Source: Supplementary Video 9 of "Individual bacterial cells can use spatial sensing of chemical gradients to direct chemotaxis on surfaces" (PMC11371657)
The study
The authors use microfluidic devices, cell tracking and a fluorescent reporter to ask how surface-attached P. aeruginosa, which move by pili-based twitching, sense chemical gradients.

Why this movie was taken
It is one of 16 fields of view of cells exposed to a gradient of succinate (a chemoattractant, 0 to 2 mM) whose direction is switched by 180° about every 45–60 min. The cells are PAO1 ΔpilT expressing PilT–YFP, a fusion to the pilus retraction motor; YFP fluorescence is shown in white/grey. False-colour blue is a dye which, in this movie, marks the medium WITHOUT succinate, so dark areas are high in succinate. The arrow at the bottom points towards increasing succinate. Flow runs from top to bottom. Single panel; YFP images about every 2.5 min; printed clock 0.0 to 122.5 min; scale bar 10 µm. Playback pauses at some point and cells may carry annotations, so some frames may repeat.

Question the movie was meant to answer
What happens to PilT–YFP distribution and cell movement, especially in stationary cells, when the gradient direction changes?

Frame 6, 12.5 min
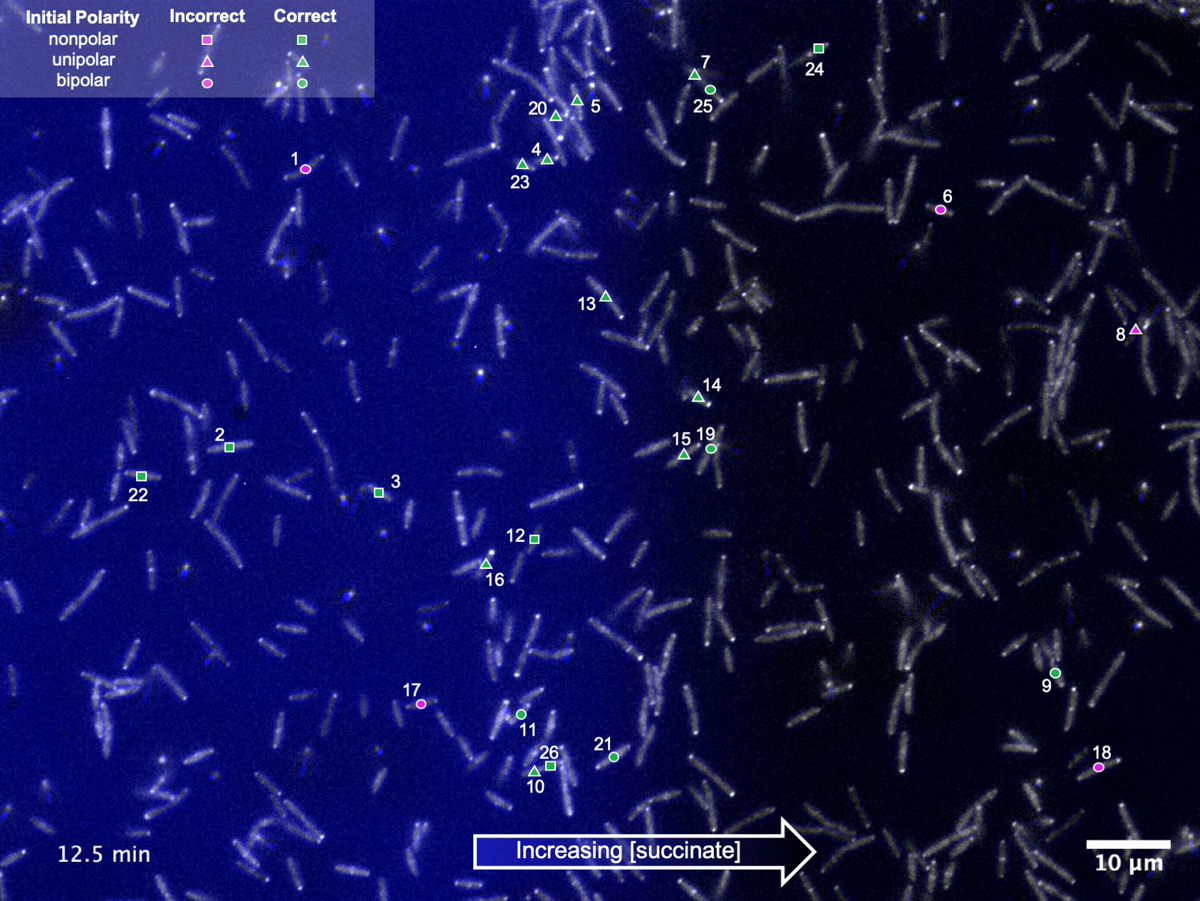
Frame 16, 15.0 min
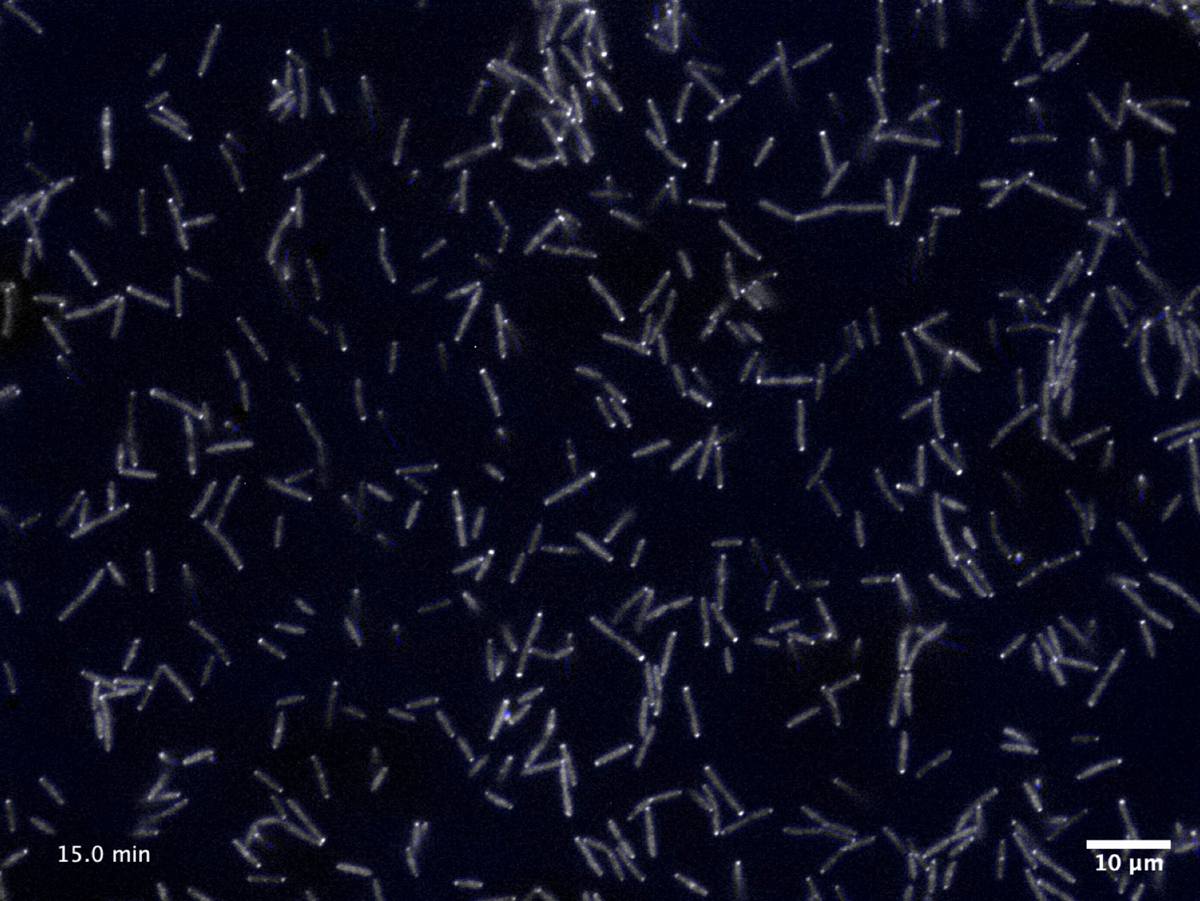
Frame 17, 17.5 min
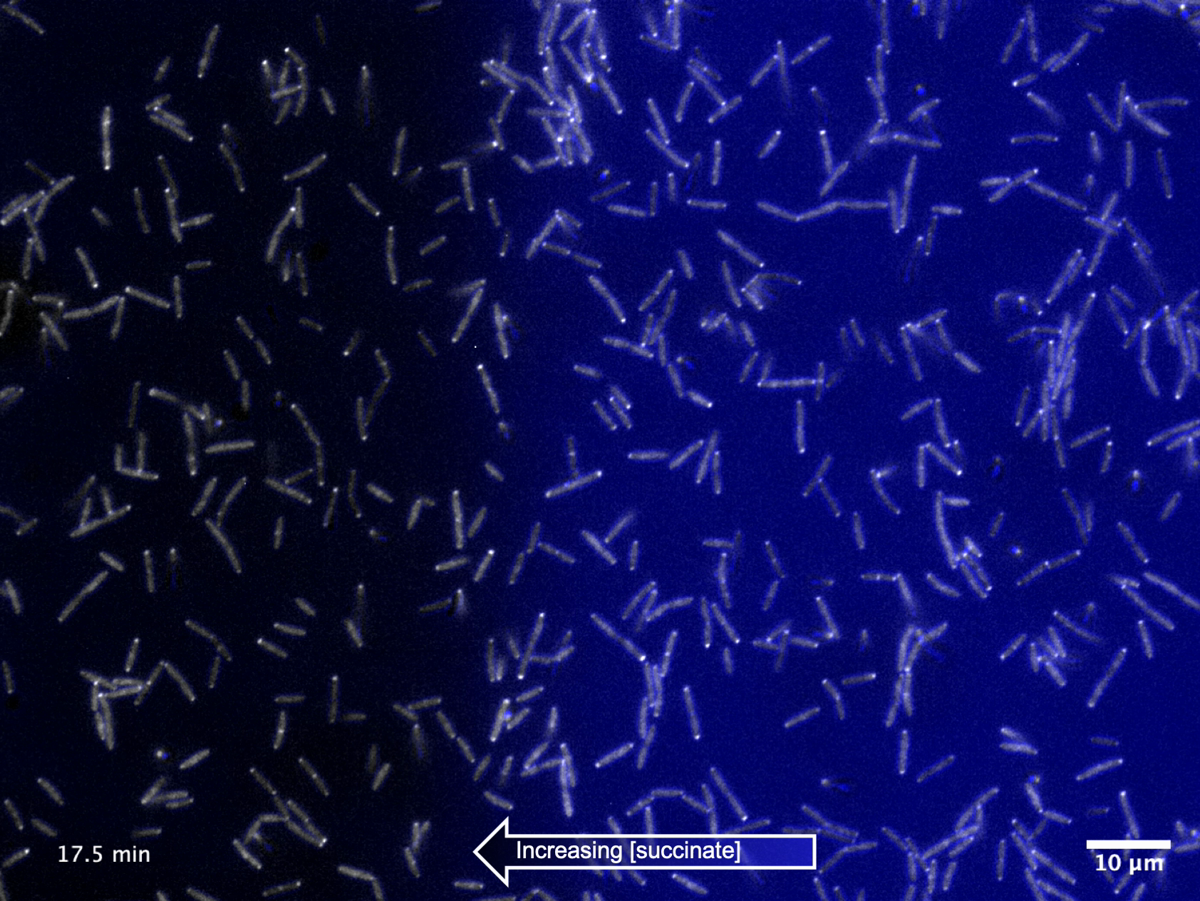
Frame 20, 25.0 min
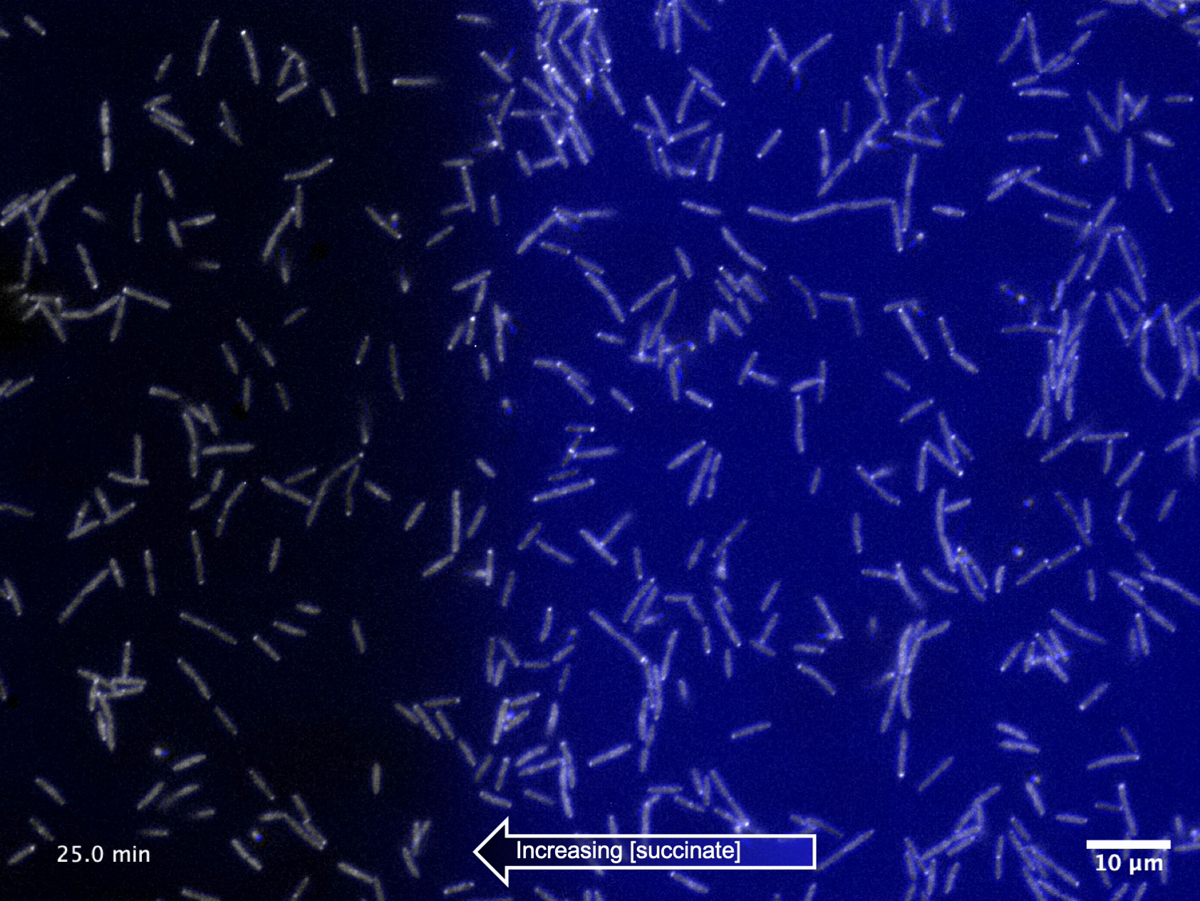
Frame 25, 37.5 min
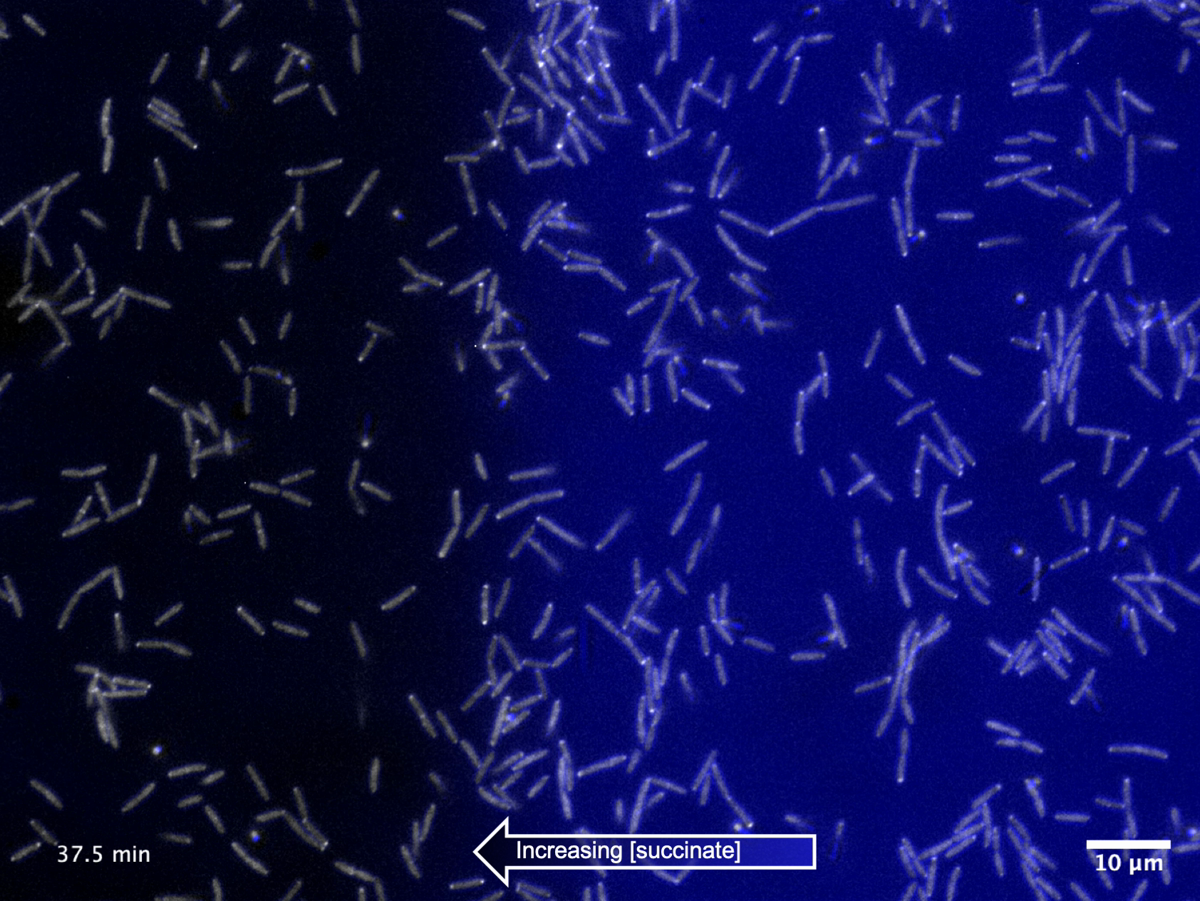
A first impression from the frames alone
The two transitions do not coincide, leaving a strip of cells in dyed, succinate-poor medium both before and after reversal. The dyed stream reaches further across the channel than its mirror image would, so cells in this strip are in dyed medium at 12.5 min and again from 17.5 min, with a brief undyed interval at 15 min. Their gradient direction flips, but their succinate level returns close to where it began, unlike cells on either side. Many 'correct' cells are here. This gives a partial internal control for the notes' concern that levels changed along with direction. The brief exposure to undyed medium remains a confound.

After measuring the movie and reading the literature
Off-centre gradient flips give a small level-matched control
When the food gradient was flipped its midline also moved about 19 µm, so a narrow band of bacteria got a reversed gradient at nearly the same food level; the four labelled responders there all chose the right end, but the numbers are too small to stand alone and the paper already shows one such cell.

The control that would settle this, the same pulse without a change of direction, is not in these movies, and I relied on the authors' marks for which cells turned correctly.

A stationary bacterium that moves its pilus motor when a food gradient flips could be reading direction, or reacting to the change in food level that comes with the flip. The first reader noticed that here the two gradients are not mirror images, so some cells keep a similar level while their direction reverses.

The geometry is seen. The half-dye line moves 19 µm between frames 6 and 17-25, with no stage drift. At 15 min the whole field is undyed. All five other movies also show an offset, from 3 to 31 µm, in either direction. The likely cause is the swap between two pairs of inlet tubes; that is inferred.

That levels return to where they began is only partly right. The gradient is wider than the strip, so levels match within 0.3 mM only in its central 7 µm; at the edges cells move between about 0.1 and 1 mM. All ten marked events in the strip are correct, but only four of the ten are level-matched.

Those four are too few alone (p=0.125). Pooled over six fields, 8/8 matched events are correct at <0.3 mM and 13/13 at <0.5 mM, from Videos 9, 8 and 13 only; these differ from a coin flip (p=0.008 and 0.0002). The transient has opposite sign in Videos 9 and 8, with matched cells correct in both. This agrees with direct sensing of direction.

Several measurements go against making more of it. Matched cells are not more accurate than the rest (p=0.58 and 0.34), the matched core is not enriched for events (p=0.31), local slope does not predict correctness (p=0.48 and 1.0), and dye calibration changes which cells count as matched (10 to 17 at <0.5 mM). The whole strip holds somewhat more events than its share of cell pixels (p=0.049), which crowding or low succinate could explain. Whether the pulse changes how many cells respond is untested.

The paper holds the core already: Fig. 5c shows one centreline cell whose level fluctuates and returns while it repolarises correctly, and Methods say ten such cells were left out of Extended Data Fig. 8. What I did not find there is the offset itself or a pooled level-matched count. That is a modest reanalysis in support of a published conclusion.

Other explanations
A. Events cluster in the strip because cells are crowded there, succinate is low and the relative gradient steep (about 60% as main reason for the enrichment, untested by a count of stationary cells). For: paper's ED Fig. 9 shows more correct reversals at low concentration in moving cells; 4 of 5 incorrect cells in Video 9 sit where the post-switch slope is ≤0.005 mM/µm. Against: over 6 fields the other 4 of 8 incorrect cells split 2 at slopes of 0.032-0.042, 1 at 0.000, and 1 (Video 9) at 0.049; correct fraction by slope is 30/33 vs 27/32 (p=0.48) and 25/28 vs 32/37 (p=1.0). So slope was not shown to matter.
B. Chance, not excluded for any claim that the strip is special. At the paper's 148/171 correct, 4/4 has probability 0.56, 8/8 0.31, 13/13 0.15. Matched vs rest: 8/8 vs 49/57 (p=0.58), 13/13 vs 44/52 (p=0.34), two-fold match 6/6 vs 51/59 (p=1.0). Only the loose <1 mM cut gives 21/21 vs 36/44 (p=0.046, uncorrected) and it is not really level-matched.
C. The pulse changes how many cells respond (about 25%, untested). ED Fig. 8 links recent decreases to more events, and strip cells in Video 9 saw a brief rise then fall. A direction-neutral pulse cannot by itself choose a pole, but the incoming front might briefly have a direction; 2.5-min frames cannot show that.
D. Drift or display artefact: drift rejected. Display non-linearity shifts the matched zone but not the offset.

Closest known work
PMC11371657 (source, opened): same experiment and same argument, including one level-returning cell (Fig. 5c); left over is only the description of the offset and the pooled count, 8/8 or 13/13. PMC4272253 (opened, passages): Dictyostelium in gradients with independently set space and time derivatives; same logic, different organism, and there falling levels suppress direction sensing. PMC12632253 (opened, passages): review accepting the PilT relocalisation as spatial sensing; no level-matched test in the passages read. PMC9734745 and PMC10519157: seen in search only, not opened. The device paper (ref. 33) was not found by search.

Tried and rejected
Drift as cause of the offset: ≤0.2 px. Higher accuracy in matched cells: not significant at <0.3, <0.5 mM or two-fold. Slope as predictor of correctness: not significant. Enrichment in the matched core: not significant, p=0.31. Counts in checks included legend symbols; a check removed them and checks checked three fields by eye: 57 correct, 8 incorrect. The cluster was viewed but cells overlap and it was not rescored.

